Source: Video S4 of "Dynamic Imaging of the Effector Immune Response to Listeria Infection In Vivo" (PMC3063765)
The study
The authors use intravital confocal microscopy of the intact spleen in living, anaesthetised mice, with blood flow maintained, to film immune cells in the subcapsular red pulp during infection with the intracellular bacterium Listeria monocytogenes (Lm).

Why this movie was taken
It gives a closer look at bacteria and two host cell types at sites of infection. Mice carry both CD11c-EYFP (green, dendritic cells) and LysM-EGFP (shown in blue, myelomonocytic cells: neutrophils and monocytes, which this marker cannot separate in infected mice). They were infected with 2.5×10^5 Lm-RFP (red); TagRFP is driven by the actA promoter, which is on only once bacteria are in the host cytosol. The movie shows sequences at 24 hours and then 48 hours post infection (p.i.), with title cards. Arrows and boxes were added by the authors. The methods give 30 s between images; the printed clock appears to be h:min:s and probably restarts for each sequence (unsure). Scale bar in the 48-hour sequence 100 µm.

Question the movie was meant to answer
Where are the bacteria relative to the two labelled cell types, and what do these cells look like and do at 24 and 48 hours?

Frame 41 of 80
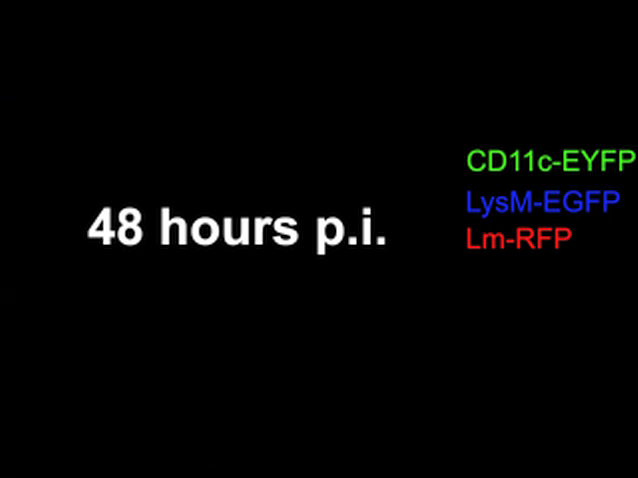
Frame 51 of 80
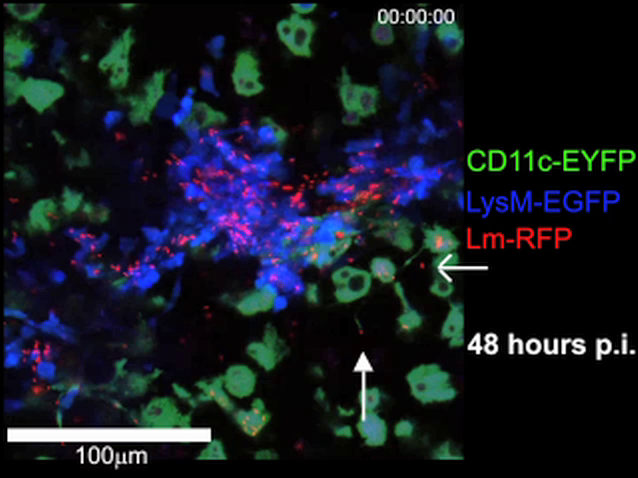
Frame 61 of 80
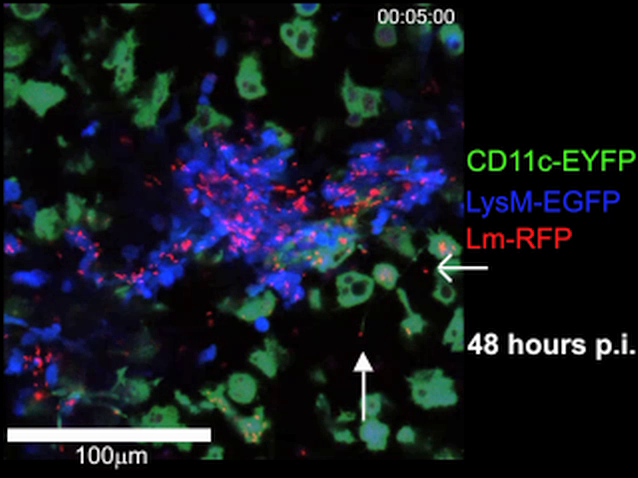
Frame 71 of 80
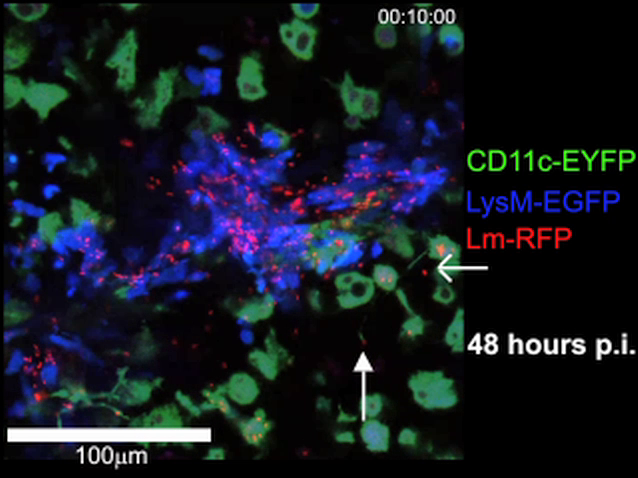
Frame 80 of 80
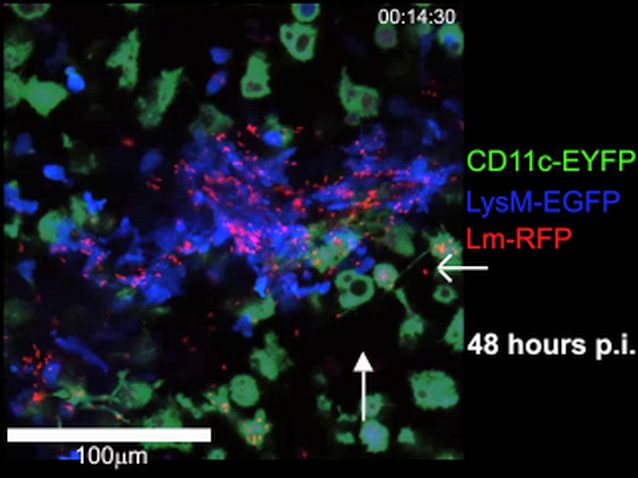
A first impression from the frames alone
One Lm-RFP bacterium stays at the tip of a flexible CD11c process, is drawn to the cell margin, then seems to go out again. Seen: the punctum stays at the process tip while the process bends and changes length. It lies at the cell margin around clock 12 min, and a process with a punctum at its tip leaves the same margin by the end. Known: actin-driven Listeria normally move steadily, and a protrusion usually ends in uptake by a neighbour or collapse. Inference: reversible retraction with no recipient cell suggests a dendrite that has caught a bacterium, or a protrusion probing repeatedly. If it is a protrusion, living tissue may allow several attempts at spread from one host cell. Continuity between the two extensions is likely but not certain, because the process is near the detection limit between them.

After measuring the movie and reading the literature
Bacterium swinging on an immune-cell tether
In a living mouse spleen, one Listeria bacterium at the tip of a hair-thin immune-cell extension swings about for 12 minutes, is then seen at the cell edge, and within about two minutes is again at the tip of a short extension from another point of that edge, with no recipient cell seen.

Two things limit this finding at the start. It is one event, with no repeat in the three other movies checked. And the tests that would settle it (depth, membrane topology, actin, flow) cannot be made in this movie.

The authors' arrow and legend already call this structure a listeriopod: a Listeria-tipped extension of a dendritic cell. I found no description of its movement in the passages read. Fig S4, which shows it, was not available.

The pixels support what the first reader saw. A red punctum is at the end of a thin green process in 27 of 30 frames. Relative to the cell it moves 2.5 µm per 30 s, against 0.43-0.48 µm for four of four control puncta, so the motion is real. Its mean squared displacement stops rising after about 1.5 min: it swings on a tether and is not driven steadily outward. In frame 75 the punctum is at the cell margin, in 76 it dims, in 77 it is undetected, and in 78-80 it is at the tip of a 6-7 µm process. The right-hand and left-hand puncta never coexist, and nothing else is nearby, so this is very probably one bacterium.

The measurements speak less clearly for retraction. The traced length does fall from about 20 µm at 69-71 to 10 µm at 73-74, when the process is continuous to the cell. But it had also gone from 11.6 to 20.2 µm between 68 and 69, the base was often near background, and the tip dims at 63 and 71. The reappearance follows a 13 µm sideways jump, with the exit point moved about 8 µm. Green under the right margin stays raised to frame 80, as if the process still entered there, though I did not run a control on other sides of the cell. A process that pivots and is partly hidden by the cell body explains frames 74-78 at least as well. I give that 0.5, and a full retract-and-extend cycle 0.25.

Whether the bacterium is inside a protrusion or caught on the outside is untested. RFP driven by actA favours a protrusion; the capture of Listeria by these cells keeps the other reading open. The parent cell is probably the vacuolated one.

Close relatives are known: proposed long Listeria protrusions of about 15-20 µm in culture, and HIV-tipped dendritic-cell filopodia of 10-20 µm that pivot at their base. What is left as new is a measured swing of one tip-borne Listeria in a living spleen.

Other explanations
1. Pivot without full retraction (0.5, the leading account of frames 74-78). For: 13 µm sideways jump; traced exit moves about 8 µm; green just under the right margin, about 16-26 in 51-68, is 33-45 in 72-80, as if the process still entered there; the neighbouring fibre is seen partly, then fully, as though moving through focus; the tip dims at times. Against: at 73-74 the process is continuous to the cell and only about 10 µm long. A control of the margin signal on other sides of the cell was not run, so it may be a cell-edge change.
2. A dendrite that caught an outside bacterium (about 0.3). For: scDC in this paper capture Lm and extend and retract dendrites; no recipient is seen. Against: RFP reports actA expression after cytosolic entry, though a released RFP+ bacterium is possible. Cannot be tested here.
3. Different bacterium or process after frame 74 (0.1). For: different exit site, one frame without signal, a faint process already present at the lower left. Against: exclusive timing; empty surroundings.
4. Passive swinging in residual flow (about 0.35 as the motor; compatible with 1). No flow marker in this movie. Anchored puncta nearby barely move, which does not test flow.
5. Registration, codec or focus artefact as the whole explanation (about 0.03). Control puncta and frame differences argue against it; faint codec residue is present.

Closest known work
Nearest opened: PMC3063765 (source; keyword passages): the same structure, called a listeriopod.
- PMC6363384 (eLife 2019, opened at keyword passages): proposes extracellular Lm protrusions, about 15-20 µm in the example, reaching non-adjacent cells in epithelial culture. Same length, no adjacent recipient; differs in being in vitro epithelium and ending in uptake.
- PMC3369929 (opened at keyword passages): HIV-tipped filopodia of 10-20 µm on infected DC 'routinely pivoting at their base'. Same geometry and motion; differs in being a virus, in vitro, and Diaph2-dependent.
- PMC12421892 (opened, keywords): timing of Lm protrusions between cultured cells.
- PMC3154492 (opened, keywords): abortive protrusions in CSNK1A1-depleted cells.
- PMC3930863 and PMC5958313 (opened, keywords): nothing found on retraction, or on listeriopods in liver.
- PMC12165337 (abstract only): Shigella vacuole-like protrusions held by a membranous tether.
- Robbins et al. 1999, cited in PMC6363384, was not found or read and may already describe repeated or retracting protrusions.
Left as new: the measured swing of one tip-borne Lm in a living spleen (n = 1).

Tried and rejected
- Tissue drift as the cause of tip motion: rejected with cell-frame correction and 4 control puncta.
- A second bacterium arriving: a census of the dark area found none.
- Repeated or spliced frames: none.
- Tracing the hidden base: unreliable before frame 72.
- Green sum as proof of one process: too variable to count as proof.
- A repeat in S3, S9, S10: none found.
- Not run: margin-signal control on other sides of the cell; a census of bacterium-free DC dendrites for comparison.

